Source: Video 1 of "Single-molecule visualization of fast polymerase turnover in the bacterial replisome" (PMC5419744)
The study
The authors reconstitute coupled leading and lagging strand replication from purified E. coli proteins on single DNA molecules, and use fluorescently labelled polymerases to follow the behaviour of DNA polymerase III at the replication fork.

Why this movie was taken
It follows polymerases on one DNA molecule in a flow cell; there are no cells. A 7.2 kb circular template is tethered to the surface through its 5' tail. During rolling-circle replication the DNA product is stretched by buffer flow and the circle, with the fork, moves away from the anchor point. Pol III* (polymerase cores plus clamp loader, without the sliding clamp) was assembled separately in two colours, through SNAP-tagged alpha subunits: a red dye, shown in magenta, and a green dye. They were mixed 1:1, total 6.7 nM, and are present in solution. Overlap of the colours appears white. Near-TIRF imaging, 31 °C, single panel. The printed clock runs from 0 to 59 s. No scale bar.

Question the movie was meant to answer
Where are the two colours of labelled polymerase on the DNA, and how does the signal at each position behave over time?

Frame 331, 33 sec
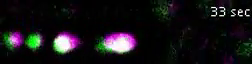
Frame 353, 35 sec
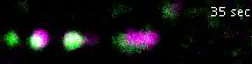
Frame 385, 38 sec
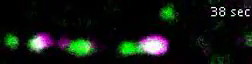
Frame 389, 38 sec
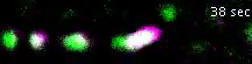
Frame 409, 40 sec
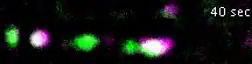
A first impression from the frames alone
Much of the tether's lengthening from 32 to 42 s occurs behind the rear cluster, not next to the leading end. Seen: from about 32 to 42 s the front cluster advances about one and a half spot-widths. The nearer trailing site hardly moves, and the gap from it to the rear cluster grows from a little over one spot-width to a little over two. The gap from rear cluster to front grows by only about half a spot-width. The gap between the two trailing sites changes little. Known: fork synthesis should add DNA at the leading end, and extra drag should stretch neighbouring upstream segments by similar fractions. Inference: this segment was gaining length in another way. Options are conversion of compact SSB-coated single strand to longer duplex as Okazaki gaps are filled, slow release of slack or a sticking point, or sliding of the rear cluster along DNA. If it is gap filling, tip position in such assays partly reports lagging-strand completion behind the fork. My notes attributed these steps to general graded stretching and did not see that one segment keeps the gain.

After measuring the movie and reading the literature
DNA well behind the fork lengthens unevenly, stepwise
On one replicating DNA molecule, a patch of polymerases left behind the copying machine moves outward by far more than the DNA nearer the anchor stretches, partly in sudden steps shared with the front, but the patch holds several unresolved binding sites, so how much of this is true lengthening and what causes it cannot be told from the movie.

Two things limit this finding. The rear cluster is several unresolved sites, and no marker in the movie can test the cause.

The movie shows one DNA molecule held at the left and stretched by flow, with polymerases at the front and others left behind. The first reader saw that from 32 to 42 s the stretch between the nearer trailing site and the rear cluster lengthened more than the stretch ahead of it.

By centroids this is right for this molecule. The gap between trailing sites grew 8%, the gap to the rear cluster 74% (+21 px), and the gap from there to the front 14-25% (+8 to +14 px). A fixed surface spot excludes drift.

The change is stepwise. In 2 of 7 abrupt front movements, at frames 350 and 406, the rear gap kept 7-8 px while the gap ahead kept 6 px and the gap between trailing sites almost nothing. In the other five it kept little, or lost length. The largest front jump, at frame 318, left the cluster in place. In the frame-350 step the parts of the cluster move together with little change in patch width, so real lengthening is the simplest reading. In the 406 step the patch also changes shape, so turnover may contribute.

Turnover clearly matters later: the main red part stays in place and fades while the green patch broadens and its weight moves forward. The kept gain therefore depends on which site is followed: x1.40-1.51 for the rear fitted site, x1.81 for the front one, and none (x0.95) if a site seen at frames 480-500 is the original. A uniform elastic chain whose near segment grows 8% allows at most x1.15. Uneven lengthening is thus likely, unless that last site is the original.

Video 2 repeats the strong growth behind a trailing site (x1.7), but the gap ahead grows equally: a partial repeat, 1 of 1 movie.

The paper plots the rise in Fig 4A without comment in the passages read. The nearest published result is sudden unravelling of SSB-coated strand in leading-strand-only replication (PMC4041431). Labelled SSB in the same assay shows no fixed signal behind the fork when free polymerase is present (PMC6486552), which, with the brief steps, weighs against continuous gap filling. Release of a compact stretch, loop or sticking point remains possible but untested. Permanent markers with DNA stain or labelled SSB would decide.

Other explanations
(1) Segment-specific unpacking of one moving site, about 25%. Release of a compact state (SSB-coated strand, loop, sticking point).
- For: the x1.74 centroid gain; chain models exclude tension alone; fast swings give R-T2 only about 0.24 of front motion, against 0.5-0.65 of the slow gain; sudden unravelling is published for SSB-ssDNA.
- Against: R is composite; kept gain in only 2 of 7 front jumps, with F-R gaining nearly as many px in them; SSB not seen at fixed sites behind the fork with polymerase in solution.

(2) Turnover between fixed sites only, about 12%.
- For: site near the original distance at 480-500; broadening.
- Against: several parts move together with the front at 350.

(3) Continuous gap filling, about 5%.
- For: polymerases sit there.
- Against: about 15 of 21 px come in two brief steps; a check. Untested here.

(4) Graded stretching of a uniform chain alone, about 5%.
- For: both gaps grow in Video 2.
- Against: a check limit of x1.15.

(5) Sliding of the cluster, under 3%. Several sites step together with the front.

(6) Drift or focus, under 1%. Fixed surface spot.

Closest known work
- PMC4041431 (opened), nearest. E. coli leading-strand-only replisome with labelled SSB under flow: bursts of extension over 10 times faster than synthesis, read as unravelling of stored SSB-ssDNA. Same: sudden extension that is not synthesis. Different: single-stranded product, no internal markers, no lagging-strand synthesis. Left as new: internal markers placing part of a stepwise gain behind a trailing polymerase site in coupled replication (one molecule).
- PMC5419744 (source, opened). Plots the rise of the rear line; no segment analysis in what was read.
- PMC6486552 (opened). Same assay, labelled SSB: none at fixed positions behind the fork with polymerase in solution; SSB in gaps only with pre-assembled polymerase. Speaks against a long-lived SSB-coated stretch.
- PMC12377632 (search hit, a check, not opened). Tethered DNA in shear flow.
- PMC5548433. Tried, not in the open collection.

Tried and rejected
- Stage drift, repeated frames: excluded.
- R as one Gaussian spot: rejected after about frame 360.
- Uniform chain under more tension: rejected for both fitted site identities; not rejected for the site seen at 480-500.
- Replacement by a farther site as sole cause: disfavoured, because several parts step together at 349-353.
- My own first estimate, corrected: I had put the rear-site gain at 30-50% with F minus site +45%, mixing colour channels, and concluded that graded stretching was again possible. In one channel it is x1.40-1.51 against x1.24-1.30 (green) or x1.39-1.45 (red), and the chain limit of x1.15 contradicts that conclusion.
- Literature: eight searches returned no inter-site length analysis of this assay.

